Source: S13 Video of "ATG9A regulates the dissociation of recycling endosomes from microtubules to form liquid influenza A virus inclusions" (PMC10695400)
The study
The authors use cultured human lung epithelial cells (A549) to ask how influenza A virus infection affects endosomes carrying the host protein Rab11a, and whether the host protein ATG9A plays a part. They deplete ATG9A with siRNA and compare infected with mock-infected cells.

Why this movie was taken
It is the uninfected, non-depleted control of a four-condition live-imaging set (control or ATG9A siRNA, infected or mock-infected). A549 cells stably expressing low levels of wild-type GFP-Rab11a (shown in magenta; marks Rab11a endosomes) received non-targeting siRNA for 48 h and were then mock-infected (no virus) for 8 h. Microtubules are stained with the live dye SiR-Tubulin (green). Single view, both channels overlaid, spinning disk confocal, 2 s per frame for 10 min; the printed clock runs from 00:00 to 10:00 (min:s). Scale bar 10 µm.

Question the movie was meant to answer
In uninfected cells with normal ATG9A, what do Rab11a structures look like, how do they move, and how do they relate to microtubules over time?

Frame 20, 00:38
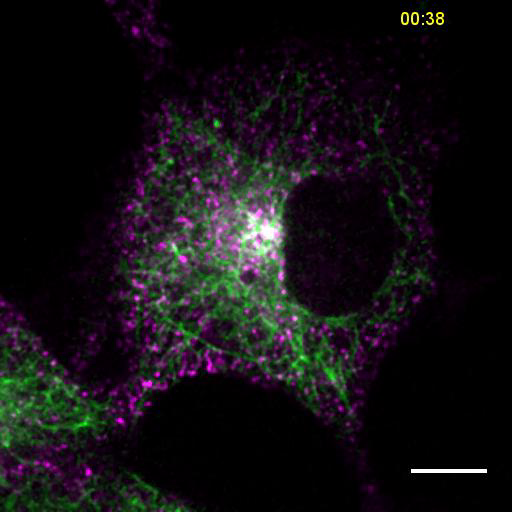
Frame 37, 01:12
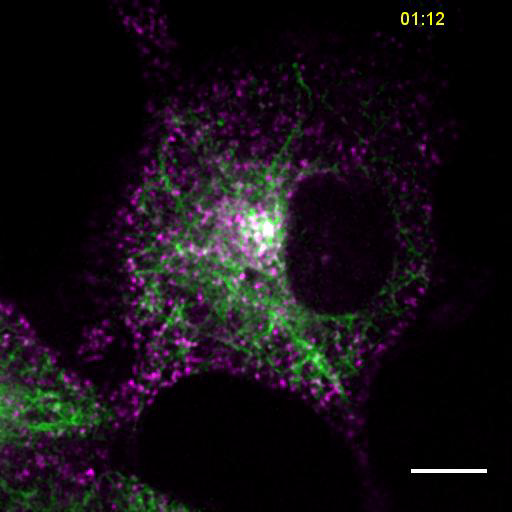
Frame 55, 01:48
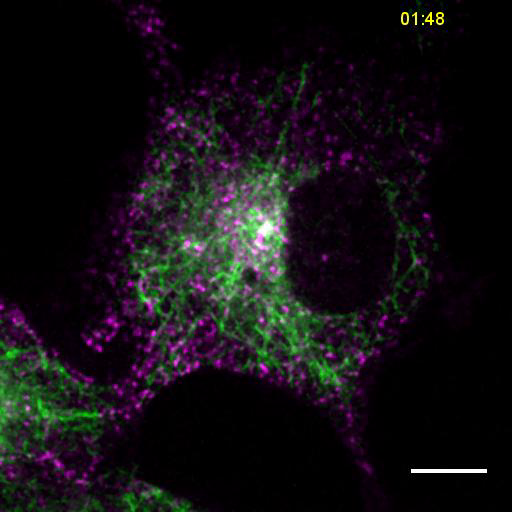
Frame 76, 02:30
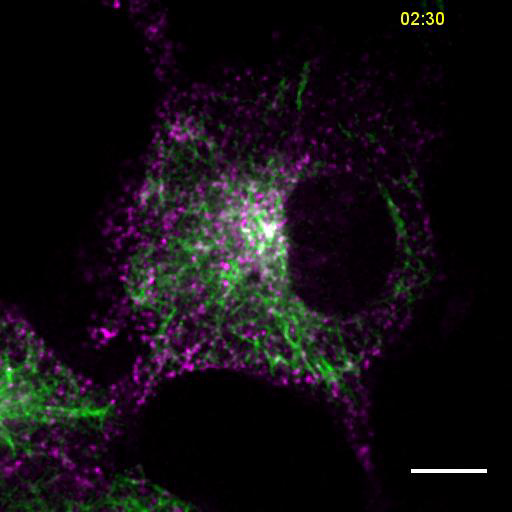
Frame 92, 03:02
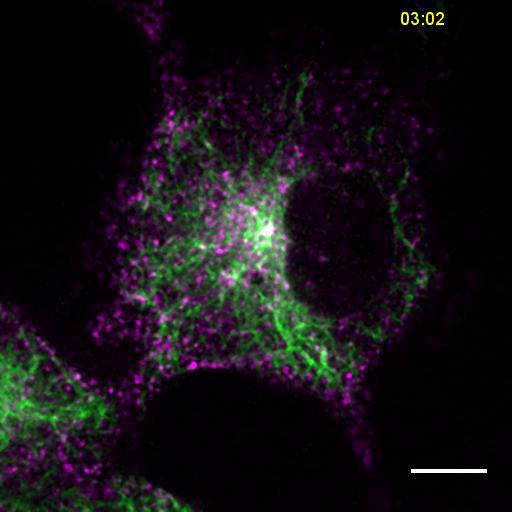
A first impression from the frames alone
A satellite microtubule node seems to persist for minutes and drift toward the hub. In nearly every sampled frame from 00:16 to 04:04, a small SiR-Tubulin-bright knot, whitish where Rab11a overlaps, sits left of the hub. Short filaments meet there, and around 03:38-04:00 several appear to radiate from it. Its distance to the hub falls from roughly 12 µm to roughly 8 µm, about 1 µm per minute, far slower than vesicle traffic. The waiting endosome of 00:38-00:58, which made tubules along a short microtubule, sat beside it. The notes describe only separate pieces (a short microtubule, a fan at 03:46-03:56). It could be a non-centrosomal organising site (Golgi element or detached centriole), a docking point for Rab11a carriers, or a microtubule crossing being reeled in. Identity between sampled frames is inferred.

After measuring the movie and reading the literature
Bright microtubule knot creeps toward cell centre
In one uninfected lung cell, a bright knot of microtubules made of two neighbouring spots lasts about four minutes and creeps inward, partly along with the network around it, and nothing measured shows that it builds microtubules.

First, what could not be tested: the movie has no marker for microtubule growth, centrioles or Golgi, so whether filaments start at this node is unknown. The finding is one node in one cell.

The first reader, from sampled frames, saw a bright microtubule knot left of the Rab11a-rich hub persist and drift inward at about 1 µm per minute. Persistence is confirmed. The knot is tracked without a gap from frame 9 to about 123 and makes a continuous streak in a kymograph. It is the brightest of 21 foci in this cell that last three minutes or more.

The drift needs two corrections. The knot is two spots about 2 µm apart joined by a bar; the left fades as the right brightens, near frame 52. Taking them as one object adds their spacing to the travel. Separately they approach the hub at about 0.5-0.7 µm/min. Also, 18 of the 21 foci in this cell move inward, and a validated flow measure shows nearby network moving the same way, with node and the area above slowing together after frame 70. Flow is not the whole account: in frames 7-76 the node outruns its median surroundings by 0.42 µm/min (95% interval 0.13-0.72); later there is no clear difference. What pulls it is unknown.

The evidence for an organising site is mixed. A fan of filaments meets the node around frames 108-132, where a radial score reaches the 80-95th percentile of bright peaks; for the left focus it is also high at frames 60-68. At other times it is mostly unremarkable, and the 2-4 arms match an ordinary bright peak, mean 3.23. Rab11a is raised in 12 of 14 samples, often within the range of other peaks.

Long-lived foci occur in all three other movies opened, but without this cell's inward bias (35/62, 55/101, 59/116 inward). The pair search failed to find the known pair, so repetition of the paired form is untested. All four movies carry the taxane-based dye; a dye-free antibody stain of one cropped mock cell shows no evident knot, so some dye bundling cannot be excluded.

The paper does not report the node: text, Fig 6, S6, S7 and the three response files were checked. Nearest known are cytoplasmic growth foci in interphase 3T3 cells (PMC6698575).

Best reading: a two-ended microtubule tangle or bundle, moved partly by network flow and partly by itself (50%). An organising site (22%), dye bundling (13%) and a centriole or cilium (10%) remain open. EB3 with centrin would decide.

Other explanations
1. Non-centrosomal organising site (Golgi element or clustered minus ends), about 22%. For: late fan, top brightness of 21 foci, early excess speed, often Rab11a-rich; cytoplasmic growth foci known (PMC6698575). Against: arms ordinary, radial score mostly unremarkable. Needs EB3, gamma-tubulin, CAMSAP2, GM130: cannot be run. 
2. Detached centriole, second centrosome or short cilium, about 10%. For: two dots about 2 µm apart. Against: the brightest tubulin hub is elsewhere, the dots swap brightness and fade, and the speed (0.5-0.7) exceeds the 0.13-0.35 µm/min averages for centrioles in cytokinesis. Needs centrin: cannot be run. 
3. Bundling by the dye (200 nM SiR-Tubulin; 8 h in legend, 10 h in Methods), about 13%. For: taxanes form bundles and asters (abstracts only); all 4 movies with the dye have persistent foci; the dye-free antibody stain of a mock siNT cell (S6A) shows no evident bright knot. Against: that panel is one cropped, fixed cell and cannot show duration. 
4. Unrelated crossings linked together, under 5% for frames 9-123 given the continuous track; the hand-over between foci is a mild form.

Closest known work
Nearest: PMC6698575 (opened): 113 cytoplasmic foci of microtubule growth in 89 interphase 3T3 cells, 1-3 per cell, not Golgi-associated, mostly about 5.6 µm from the cell margin, mapped with EB3. Same: a local non-centrosomal microtubule focus in an interphase cell. Differs: growth was measured there; ours has no growth marker, is deeper, and drifts. Left as new: one paired focus with slow inward drift and Rab11a contact, in one A549 cell. 
PMC9307276 (opened): PCM clusters in cells lacking centrioles, SiR-tubulin imaged, dynein-type runs up to 2 µm/s; differs in condition and speed. 
PMC2893098 (opened): centrioles in cytokinesis, 0.13-0.35 µm/min average; differs in stage, marker and is slower. 
PMC9597181 (opened): centrosome cohesion review, background. 
PMC8933627 (abstract only): Rab11-dependent centrosome movement before abscission. 
PMC2194920, PMC4015978 (abstracts only): taxane-related asters and bundles.

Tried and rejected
Greedy-tracker lifetimes across movies: non-specific, caught clock digits; replaced by linked 30 s windows. First flow measurement: its synthetic control returned zero, discarded; redone with passing controls. Hedgehog score: first script crashed; rerun reached 0.97 on a synthetic aster, but a straight filament also scores, so arms were counted. Pair search: 0 in this movie, so it failed on the known pair; its counts elsewhere are not used as proof. Whole-cell phase correlation: near-zero x shift while the hub moved several px; not used. Dark-hole tracking: jumped by frame 181; not used. The hub in S12 is uncertain: the automatic pick was a peripheral bundle, so a hand-set perinuclear point was used.

